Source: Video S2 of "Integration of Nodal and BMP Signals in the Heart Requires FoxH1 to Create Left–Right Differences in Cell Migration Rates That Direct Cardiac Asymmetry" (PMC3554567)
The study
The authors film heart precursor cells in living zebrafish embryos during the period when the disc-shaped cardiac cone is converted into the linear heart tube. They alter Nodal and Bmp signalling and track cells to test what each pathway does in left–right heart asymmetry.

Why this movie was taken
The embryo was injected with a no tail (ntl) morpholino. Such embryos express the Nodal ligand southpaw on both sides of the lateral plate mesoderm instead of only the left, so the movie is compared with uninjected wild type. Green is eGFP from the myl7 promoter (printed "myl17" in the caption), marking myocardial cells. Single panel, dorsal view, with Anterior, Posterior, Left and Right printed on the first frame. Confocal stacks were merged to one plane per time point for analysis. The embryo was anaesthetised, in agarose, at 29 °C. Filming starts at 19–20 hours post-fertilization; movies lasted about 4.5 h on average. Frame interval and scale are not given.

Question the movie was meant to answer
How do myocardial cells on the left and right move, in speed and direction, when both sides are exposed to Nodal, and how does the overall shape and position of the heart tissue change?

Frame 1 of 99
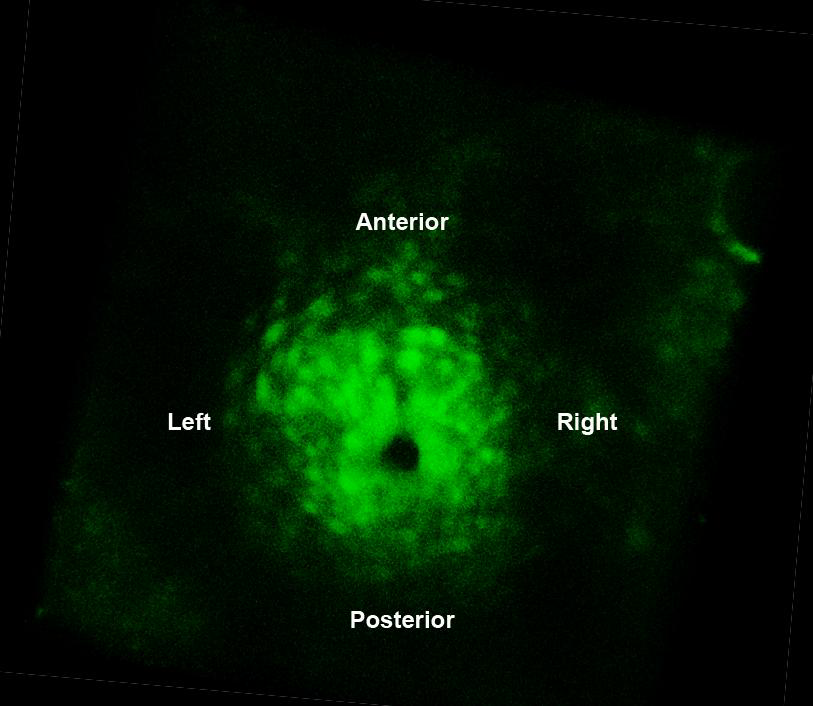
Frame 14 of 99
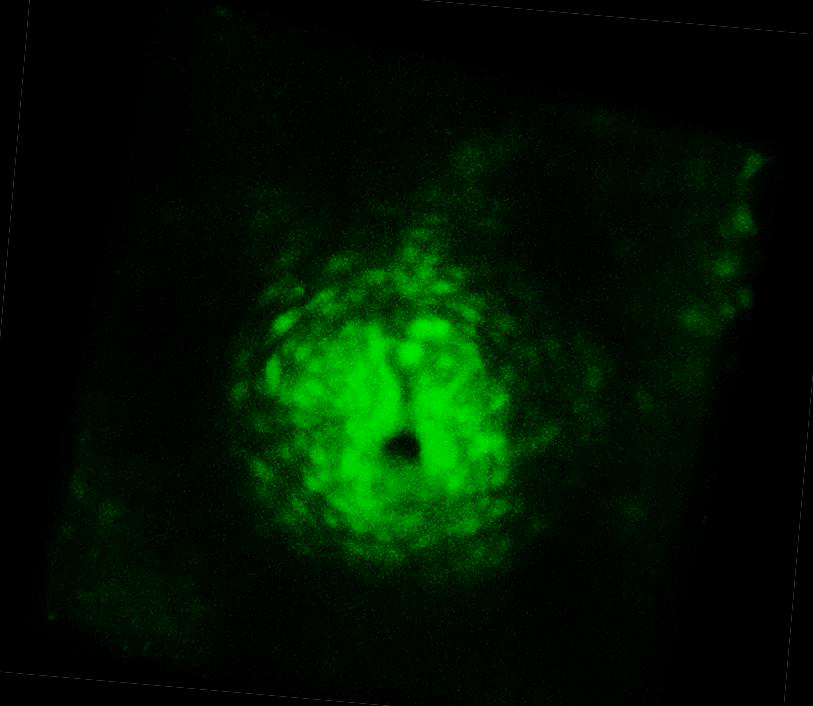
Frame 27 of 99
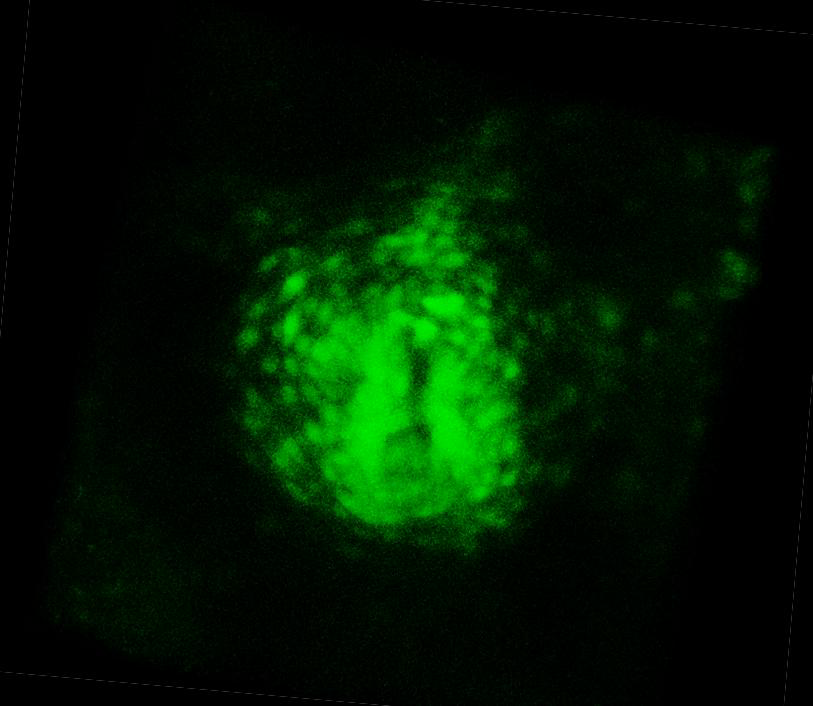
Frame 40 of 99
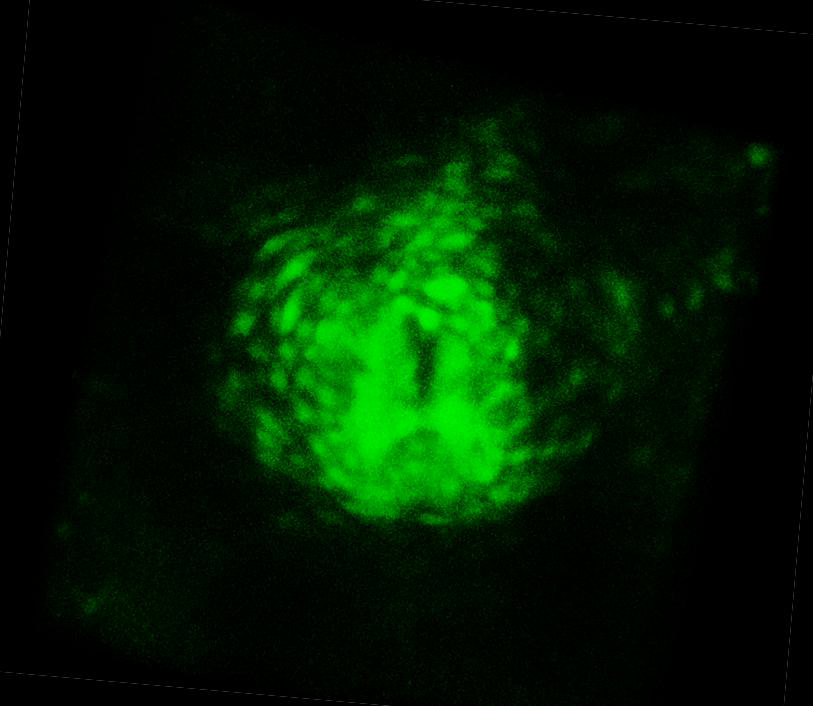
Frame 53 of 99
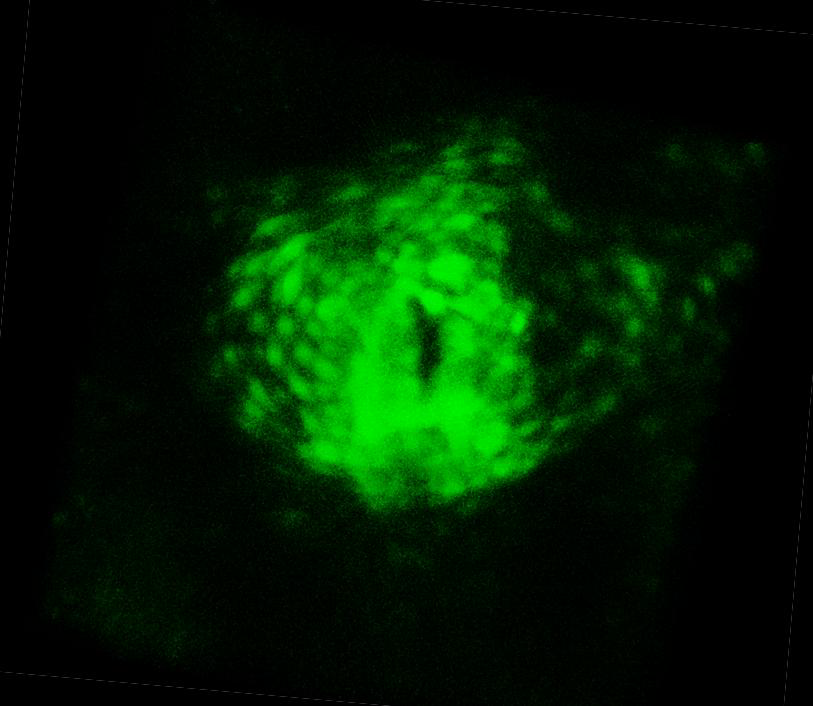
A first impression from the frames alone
The original lumen, the dim posterior dome and the final sharp rear arch may be one nearly fixed opening. Frames: the round opening of frames 1-20, the dim dome of frames 26-51 and the arched rear edge of frames 59-99 lie at almost the same midline place. Their position shifts forward by only about one lumen diameter, while left-rim cells advance several times that. The notes treat these as three structures: a lumen being covered, a folding shelf and a new edge. A simpler reading is that the lumen never closes or moves far. Its floor becomes visible as dim tissue, and the posterior rim streams forward past it, leaving its front lip as the arch. Established: the inner cone is mainly ventricular and leads to the arterial end. Inference: the cone's opening becomes the arterial mouth, and bilateral Nodal does not stop it acting as a fixed pivot.

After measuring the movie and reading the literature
Heart opening stays put as tissue slides past
In one zebrafish embryo treated so that the left-right signal Nodal is on both sides, the midline front lip of the early heart's central hole moves little and can be followed into the rear arch of the heart tube, while tissue from behind moves forward up to it and may slide beneath.

The zebrafish heart begins as a shallow cone with a central hole and becomes a tube. The first reader proposed that in this ntl morphant, where Nodal is on both sides, the early hole, a later dim dome and the final rear arch are one nearly fixed opening. The decisive tests, unmerged stacks and a marker for the arterial end, are not available; what follows is one embryo seen in a merged plane.

The placement is right at the midline. In 4 of 4 midline strips a bright-to-dim edge can be followed from the first frame to the last. It moves forward 13-34 pixels against a starting hole about 35 pixels long. Left-rim tissue moves 183-222 pixels and the front of the midline column 100-137. Lower-left background shifts at most 2 pixels in y. Fixity is relative: the lip advances in frames 50-65, and tissue at its sides moves more.

The account needs two corrections. The visible hole closes by frame 27: its front edge hardly moves while its rear edge advances 35 pixels. And the dome is not a static floor. Its texture travels forward, reaches the lip at about frames 55-62 and is lost there. A dim shelf then remains behind the arch.

The best reading is the known folding of the cone, carried out symmetrically, with the front lip as the dorsal edge of the arterial mouth and the posterior rim forming the floor. That the rim goes beneath is inferred: 0 of 6 points followed from behind the lip were seen to cross it. The paper's Figure 1B shows 5 of 5 centre tracks ending ahead of the lumen's level, which supports passage, though cells that could be tracked cannot have been wholly hidden. Tilting of the cone in projection remains the main rival.

The other movies limit the claim. The sequence recurs in 1 of 5, the bmp4/spaw double morphant, where the lip travels 86 pixels. A near-fixed lip recurs in 1 of 5, wild type. None shows both. The lumen moves forward in all four movies with Nodal or FoxH1 reduced, a contrast worth testing but resting on one movie each.

The source paper plots the centre tracks; the passages read do not describe the lumen. A review already says the apex anchors the future outflow tract, and posterior-disc Hapln1a ends ventral in spaw mutants. This is a new instance of a known movement.

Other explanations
1. Cone tilt or depth effect (15%): a nearer layer hides the hole and no tissue passes under. Tilt belongs to the known process and a merged plane cannot separate it from sliding; 0 of 6 seeds seen to cross is compatible. Against: Fig 1B centre tracks pass the lumen level.
2. Separate structures at the same place by chance (10%): against, an unbroken edge within a 13-34 px net shift and hole-dome overlap at f12-26; for, low contrast at f28-36 and f55.
3. Fixed opening with a static floor growing brighter (7%): against, closure only from the rear and forward-moving dome texture; for, late tissue behind the arch is nearly still.
4. Stage drift cancelling real movement (3%): against, bottom-left background within 2 px in y; the bottom-right patch is inconsistent.

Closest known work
Nearest, opened: PMC8230053 (review) says the disc involutes into a tube and the apex anchors the future outflow tract to the midline. Same idea; it describes leftward jogging and does not track the lumen. What is left as new is only a measured lip trace in one embryo with Nodal on both sides. PMC8752364 (opened): posterior-disc Hapln1a ends ventral in spaw mutants; supports rim-to-floor fate without Nodal. PMC9492702 (opened): convergent extension, posterior cells travel further, right primordium involutes ventrally, spaw morphants form midline tubes. PMC12539208 (opened): live ntl mutants form midline tubes within 3 h; ventricular cells round the lumen were excluded from tracking. PMC10560569 (opened): cone tilting into a tube. PMC5962599 (opened): arterial-pole progenitor sheath. All were read as keyword passages. Rohr 2008, the original involution paper, was seen only as a citation.

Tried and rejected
Patch tracking at the lip gave mixed values with failed return checks, so it was not used alone. Flow seeds behind the lip pile up at it and none of 6 crosses; expected if tissue is covered, but also if it merely stops. A 'dark hole' found again at f80-96 is the dim shelf, not a reopened lumen. The S3 automatic hole track picked a second gap and was discarded. An earlier flow script gave no output. Slit filling as a test of a hidden sheet was inconclusive. No null run of the lip path finder and no drift check of S1, S3-S6 were made.

